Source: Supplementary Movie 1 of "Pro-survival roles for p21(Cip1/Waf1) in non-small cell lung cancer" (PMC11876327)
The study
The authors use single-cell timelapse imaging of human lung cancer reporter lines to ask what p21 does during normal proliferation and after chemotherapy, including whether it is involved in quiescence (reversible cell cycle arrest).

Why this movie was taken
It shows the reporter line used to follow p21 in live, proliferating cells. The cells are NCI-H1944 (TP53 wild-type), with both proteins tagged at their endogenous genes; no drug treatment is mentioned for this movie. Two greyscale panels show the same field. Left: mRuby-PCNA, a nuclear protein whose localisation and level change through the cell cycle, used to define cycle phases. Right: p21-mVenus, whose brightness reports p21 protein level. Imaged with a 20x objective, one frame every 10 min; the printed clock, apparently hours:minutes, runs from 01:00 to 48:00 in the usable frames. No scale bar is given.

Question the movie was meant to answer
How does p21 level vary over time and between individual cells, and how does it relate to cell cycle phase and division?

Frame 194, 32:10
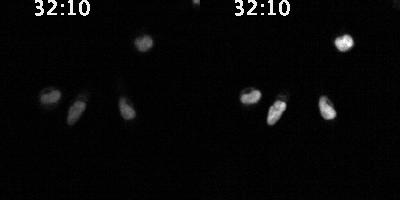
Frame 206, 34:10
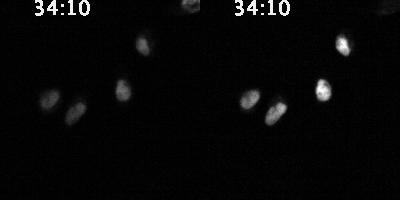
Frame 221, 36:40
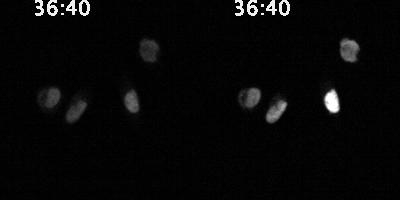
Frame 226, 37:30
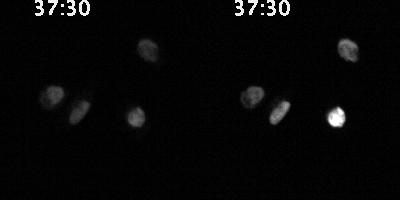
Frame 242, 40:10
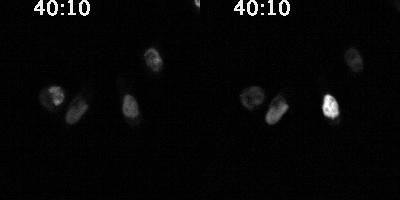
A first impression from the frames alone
Sisters swap p21 rank in mid-pause, and the later rank matches S-phase entry. Seen: from about 31:50 to 33:10 the upper sister has the brightest p21 of the four daughters. By 36:40 the order has reversed: the lower sister is much the brightest and the upper has dimmed. The upper sister then loses p21 and shows S-like PCNA by about 40:10. The lower sister stays p21-rich with smooth PCNA to 48:00. Inference: neither early nor peak p21 fixes fate in this pair, and the p21 trajectory some 12 to 15 h after birth is a better match. A late bistable p21-CDK2 decision, or damage arising or being repaired during G1, could cause this. Nuclear compaction exaggerates some brightness, but notes 9 to 11 also found the totals diverging.

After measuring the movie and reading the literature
Sister cells' p21 diverges hours into G1
In one pair of sister lung cancer cells, the amount of the cell-cycle brake p21 stayed within about 10% for roughly 12 hours after division, then fell in the sister that began copying its DNA and rose in the one that stayed paused; the reported swap in rank was largely a difference in how compact the nuclei were.

The claim is that two sisters swap p21 rank midway through a pause and that the later rank matches which one enters S phase. It rests on 1 of 2 sister pairs in one movie. The decisive tests, volume-corrected p21, CDK2 or damage reporters and many pairs, cannot be run here. The late divergence holds; the swap is weaker than it looks.

In brightness the swap is plain. The upper sister was brighter in 24 of 24 frames between 29.3 and 33.3 h (ratio 1.17) and in 1 of 39 afterwards. Its nucleus was smaller then. Summed over the nucleus, the two were level: 1.006 (0.949-1.066). Aperture size makes little difference to this. Compaction is the likeliest reason for the early lead, but not a proven one: brightness did not follow area frame by frame, and p21 relative to PCNA still shows a swap, 1.17 then 0.79. I give PCNA less weight because it was itself falling in that cell.

One measurement goes against 'early p21 does not fix fate'. From 21.6 to 27.3 h the sister that later stayed paused held about 8% more p21 in total (0 of 5 hour blocks favour the other). That lead then vanished for six hours. The sound description is near parity until about 32 h, then a split.

The split is large and two-sided. Over 33-36 h the upper sister lost about 10% per hour while the lower gained about 12%; the upper had less in 39 of 39 frames. Opposite movements exclude bleaching or a lamp change, and clipping understates the lower cell's lead. The upper sister lost most remaining p21 between 39.5 and 40.3 h, as PCNA turned granular. The lower kept smooth PCNA; its dimming at 43:20 is partly optical.

'Later rank matches entry' is partly circular, because p21 is destroyed as S phase starts. All three entering daughters show a slow fall, then a fast one, as published. In the other pair the sister richer in p21 throughout entered later, without a swap. A bistable decision, new damage or repair are all untested.

The paper does not describe this pair. Fig. 2e shows p21-high traces crossing hours after mitosis, Figs 3 and 4 contain no p21 traces, and the legend of Supplementary Fig. 3O reports discordant A549 sisters by CDK2 activity. The nearest earlier paper has correlated sisters, 9 of 64 divisions with one arrested, and p21 rising further in G1.

I judge this one example of known heterogeneity. What is left open is how often near-matched sisters split late.

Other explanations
1. Compaction makes the early U lead. For: totals equal (1.006) while mean is 1.17 and area smaller. Against: U's mean does not follow its area frame by frame (r=0.04), and 4 area-matched frames still gave mean 1.13, total 1.06. About 70% as the main cause; it cannot explain the later twofold difference in totals.
2. A true early U lead hidden by light loss. For: p21/PCNA 1.17 in 24/24 frames. Against: U's PCNA deficit deepens after it spreads, so PCNA is not a clean focus correction. About 25%.
3. No late decision: D led from the start and the difference only grew. For: 0.923 at 21.6-27.25 h. Against: the lead disappears (1.019) for the next 6 h. About 25%.
4. Focus or illumination makes the divergence. Against: opposite movements in the same frames; D's PCNA total 22.8k to 22.4k while its p21 goes 43.9k to 61.3k (11 and 16 h after birth). Under 7%, except D's step at 43:20.
5. Reverse causation: low p21 is a result of S entry. Holds for the fast fall at 39.5-40.3 h; undecidable for the slow fall.
6. Tracking swap: excluded.

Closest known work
PMC5364389 (opened; nearest): p21-GFP with mRuby-PCNA in non-transformed cells. Same: sister G1 p21 correlated (R=0.81); 14% (9/64) of divisions give one arrested and one cycling sister; p21 can rise further in G1; slow then fast p21 loss around S; bistable model. Differs: single arrest attributed to asymmetric inheritance. What is left as new: one lung cancer pair in which total p21 is near parity until about 12 h, then splits in both directions; I did not find such a sister trace in the passages read.
PMC11876327 (source, opened): discordant sisters by CDK2 activity; crossing p21 traces in Fig. 2e.
PMC8703172 (passages opened): asynchronous proliferation-quiescence decisions in daughter pairs, p27-based reporter.
PMC10673849 (passages opened): a late switch in p53 pulse period accompanies escape from low proliferation after irradiation; cites Reyes 2018, not opened.
PMC10359942 (abstract only): daughter fate set by mother p21 under glucose withdrawal, an opposing early-decision case.

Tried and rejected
Results against my reading: D's early 8% lead in total p21 (p=0.013) and the p21/PCNA swap; no frame-by-frame link of U's mean to its area (r=0.04); 4 area-matched frames with mean 1.13 and total 1.06. My first draft called the sisters equal from birth; the block test narrowed that to near parity, with equality only at 27-33 h. Block tests use few serially related blocks (4-6) from one pair, so their p values are descriptive. Rejected: clipping as cause; aperture choice for the totals; repeated frames (none). PCNA-total breaks (41.0 h L1, 41.8 h L2, 43.7 h U) lag the texture change and were not used for S entry. First tracking lost D after frame 276 and was redone. Movie S2 was viewed, not quantified.

